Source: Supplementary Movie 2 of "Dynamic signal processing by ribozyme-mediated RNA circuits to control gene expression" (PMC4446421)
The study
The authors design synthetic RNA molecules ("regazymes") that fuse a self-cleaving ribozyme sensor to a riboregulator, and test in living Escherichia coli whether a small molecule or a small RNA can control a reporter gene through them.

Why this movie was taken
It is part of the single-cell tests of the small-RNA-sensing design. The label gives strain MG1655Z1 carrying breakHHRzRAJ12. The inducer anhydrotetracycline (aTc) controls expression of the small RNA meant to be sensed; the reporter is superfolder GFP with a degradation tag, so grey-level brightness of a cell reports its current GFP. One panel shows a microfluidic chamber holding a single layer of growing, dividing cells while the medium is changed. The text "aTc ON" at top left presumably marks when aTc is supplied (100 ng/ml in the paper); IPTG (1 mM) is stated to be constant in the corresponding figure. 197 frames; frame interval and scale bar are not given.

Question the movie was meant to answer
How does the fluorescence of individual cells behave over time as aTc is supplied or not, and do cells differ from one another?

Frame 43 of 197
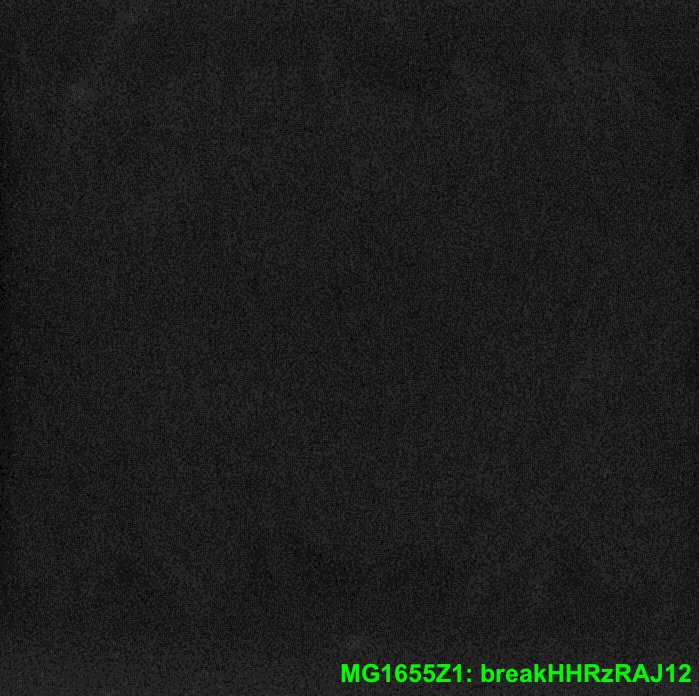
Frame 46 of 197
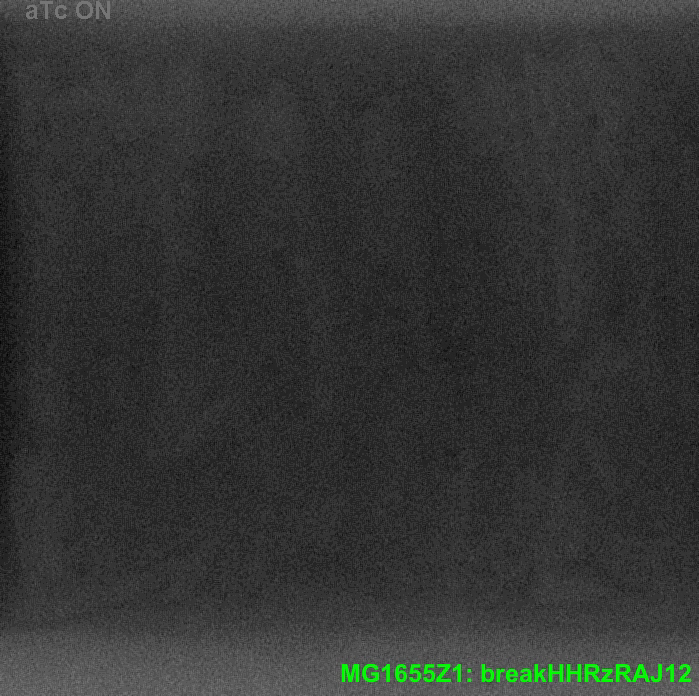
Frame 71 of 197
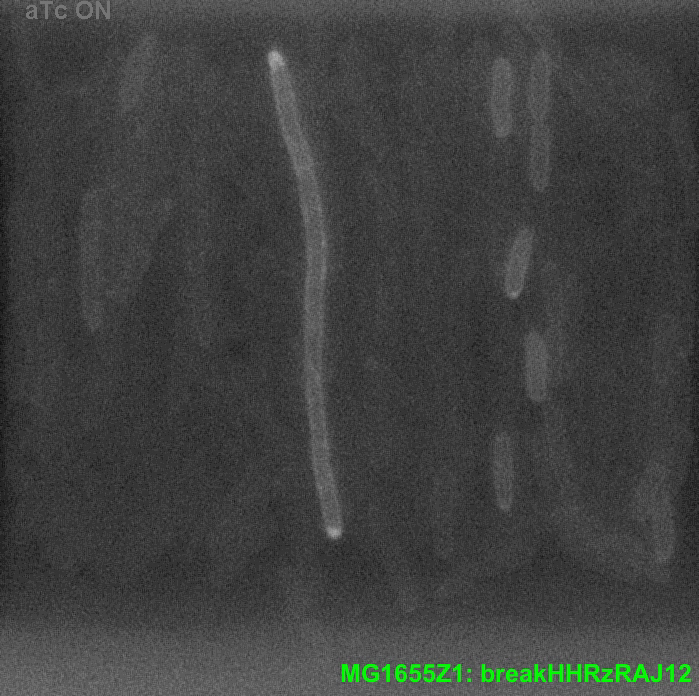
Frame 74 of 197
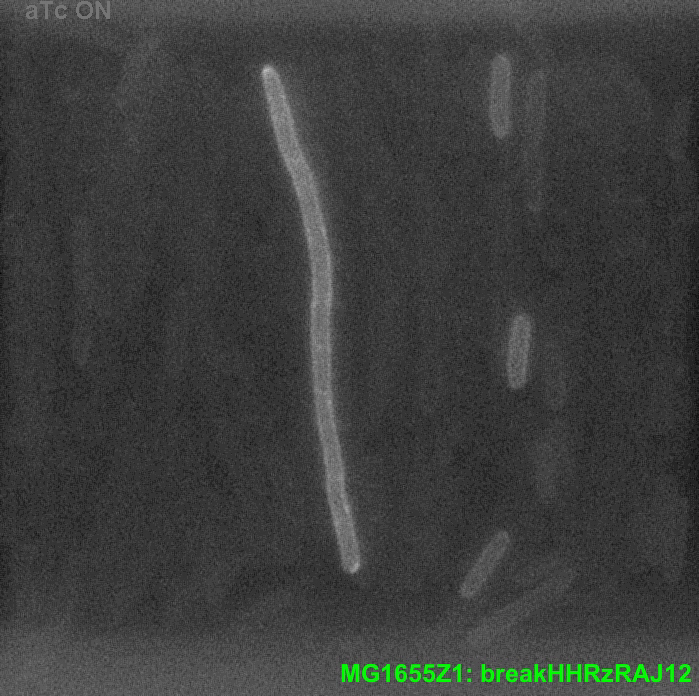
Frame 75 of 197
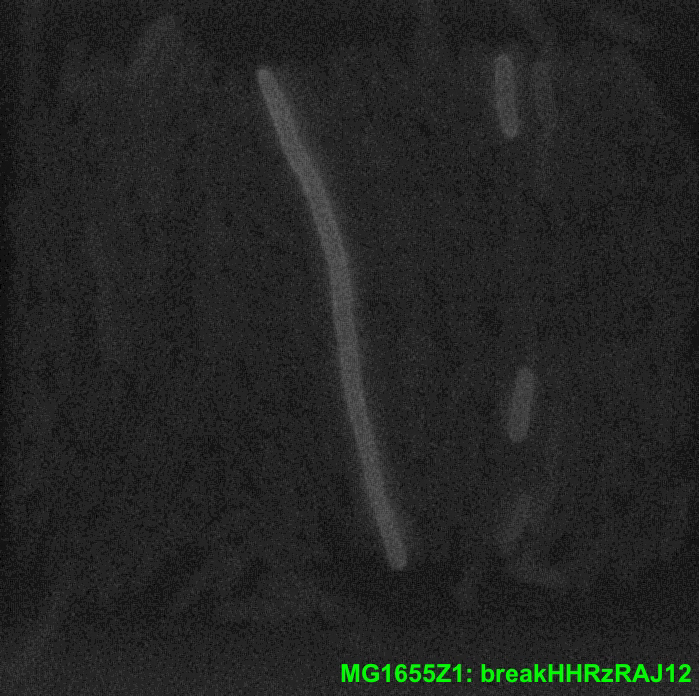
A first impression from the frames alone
Neighbouring short cells brighten one after the other, then each loses its signal while aTc stays on. Seen: one short rod becomes the brightest object of the movie by frame 62. The notes place its collapse at the next frame, leaving a dim rod. The neighbour in the file is then the brightest at frame 68 and has lost most of its signal by frame 71, while the filament does not dim. Inference: this spike and collapse is too local for a change of medium, light or focus. A membrane failure that first admits aTc or concentrates signal and then leaks it is plausible. The order, neighbour after neighbour, raises the further possibilities of shared inherited damage in sisters or of an effect passed from a failing cell to the next one. Only two cells are involved, so the sequence may be chance.

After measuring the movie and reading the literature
Two sister bacteria brighten, then fade in turn
During one inducer pulse, two sister bacteria that had stopped lengthening became much brighter than their neighbours and then lost their signal one after the other, the first within a single frame and the second over about four frames.

What cannot be tested comes first. The movie has no phase contrast, dye channel or viability stain, so death, membrane failure and the cause of the brightening are inference. The event is one pair of cells in one of three long aTc pulses.

The observation itself stands. Two short cells arise from one rod that divides at frames 52-53, so they are sisters as well as neighbours (one link of the upper cell, frames 58-59, is less sure). The lower sister, A, reaches a contrast of 63 grey levels at frame 62 and 17 at frame 63. The upper sister, B, rises from 17 to 49 by frame 68 and falls to 14 by frame 72. The channel level is steady and nothing clips. Both are visible together, so the first reader's refutations fail.

They are not the only cells that brighten. Three further short cells and the filament also rise late in the pulse, and none of these three collapses before aTc is removed. Of the short cells, B and C have clean outlines, and both keep their length for 8 and 13 frames without dividing. Growth arrest, with reporter building up, is a reasonable reading of the short cells; against it, the filament lengthens somewhat and brightens too.

The two losses differ. A vanishes to a dim rod in place in one frame, which suggests lysis or a sudden leak, though an underlying cell could have been revealed. B halves about every two frames, 15-18 min, near the paper's 12 min degradation time, but faster than cells C and E after aTc removal. B therefore need not have leaked.

The first reader also raised an effect passed between cells. B's far half is flat until about frame 61-63 and then climbs. Its clear rise therefore starts near A's collapse, which speaks mildly for that idea and corrects my earlier statement. But the distant filament also rises later, and one event cannot separate transfer, inherited damage and chance. Dye entry is possible for A and B; three other bright objects outlasted the dye.

The authors plot similar spikes in Supplementary Fig. 18, and weaker ones with theophylline in Supplementary Fig. 17, without discussion; this pair is not clearly among them. The nearest opened paper, PMC5738893, shows an ampicillin-treated cell brightening, dimming and later lysing. What is left is a single sister pair doing so in turn: a small case of a known kind. The phase-contrast images that the authors took every 30 s could settle A's fate.

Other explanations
1. Membrane failure admits aTc or tracer dye, then leaks (about 15%). For: the aTc medium contains 0.05% sulforhodamine B, and the field brightens with it. Against: C, E and the filament keep signal for several frames after the dye leaves the channel. That was measured in those cells, not in A or B, whose red channel is missing.
2. A left the focal plane or chamber rather than dimming (about 10%); B below 5%, since its rod is tracked while it dims.
3. Something passed from A to B at A's collapse (about 7%). For: B's half away from A is flat at 11-18 over f54-61, 19 at f62-63 and then climbs steadily to 50 by f68, so its clear rise begins within about a frame of A's collapse. This corrects my first version, which said B was already rising: that rise was A's glow in B's lower half (28-36 at f59-61). Measured against the whole field B's upper half does creep from 18 (f59) to 25 (f62). Against: nearest other cell C did not collapse, and the filament, well away, also brightens late. One event; timing cannot be tested.
4. Chance order within a few abnormal cells (about 40% for the order alone; overlaps the main explanation). One pair cannot exclude it.

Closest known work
Nearest: PMC5738893 (passages opened): one ampicillin-treated E. coli cell's GFP rises, then falls, and the cell later lyses. Same rise-then-loss in a single cell; differs in antibiotic, hours-long course, stable GFP, and no sister comparison.
PMC7193368 (passages opened): blue excitation arrests E. coli and kills many; possible trigger only.
PMC4692282 (passages opened): sister E. coli with a synthetic circuit have correlated fluorescence, falling to 0.67 by 24 min; sister similarity, no collapse.
PMC4446421 (source, opened): plots spikes without comment.
Left as new: one sister pair spiking and collapsing about six frames apart by an abrupt and a gradual route. Eight word-matched searches found none like it; that is weak evidence of absence.

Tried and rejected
Same cell at f62 and f68: rejected. Medium, lamp, display or clipping: rejected. Threshold segmentation merged A with neighbours, so a seeded rod fit was used. Rim-to-centre ratio was too noisy to show rim loss. The claim that B was rising before A's collapse was tested on B's far half and withdrawn. A's early lengths were discarded. Growth comparison with ordinary cells: not obtained. Movie 1's hot-pixel score is set by a fixed bright speck; only its lack of change in time is used. Matching Supplementary Fig. 18 to individual cells was not possible.

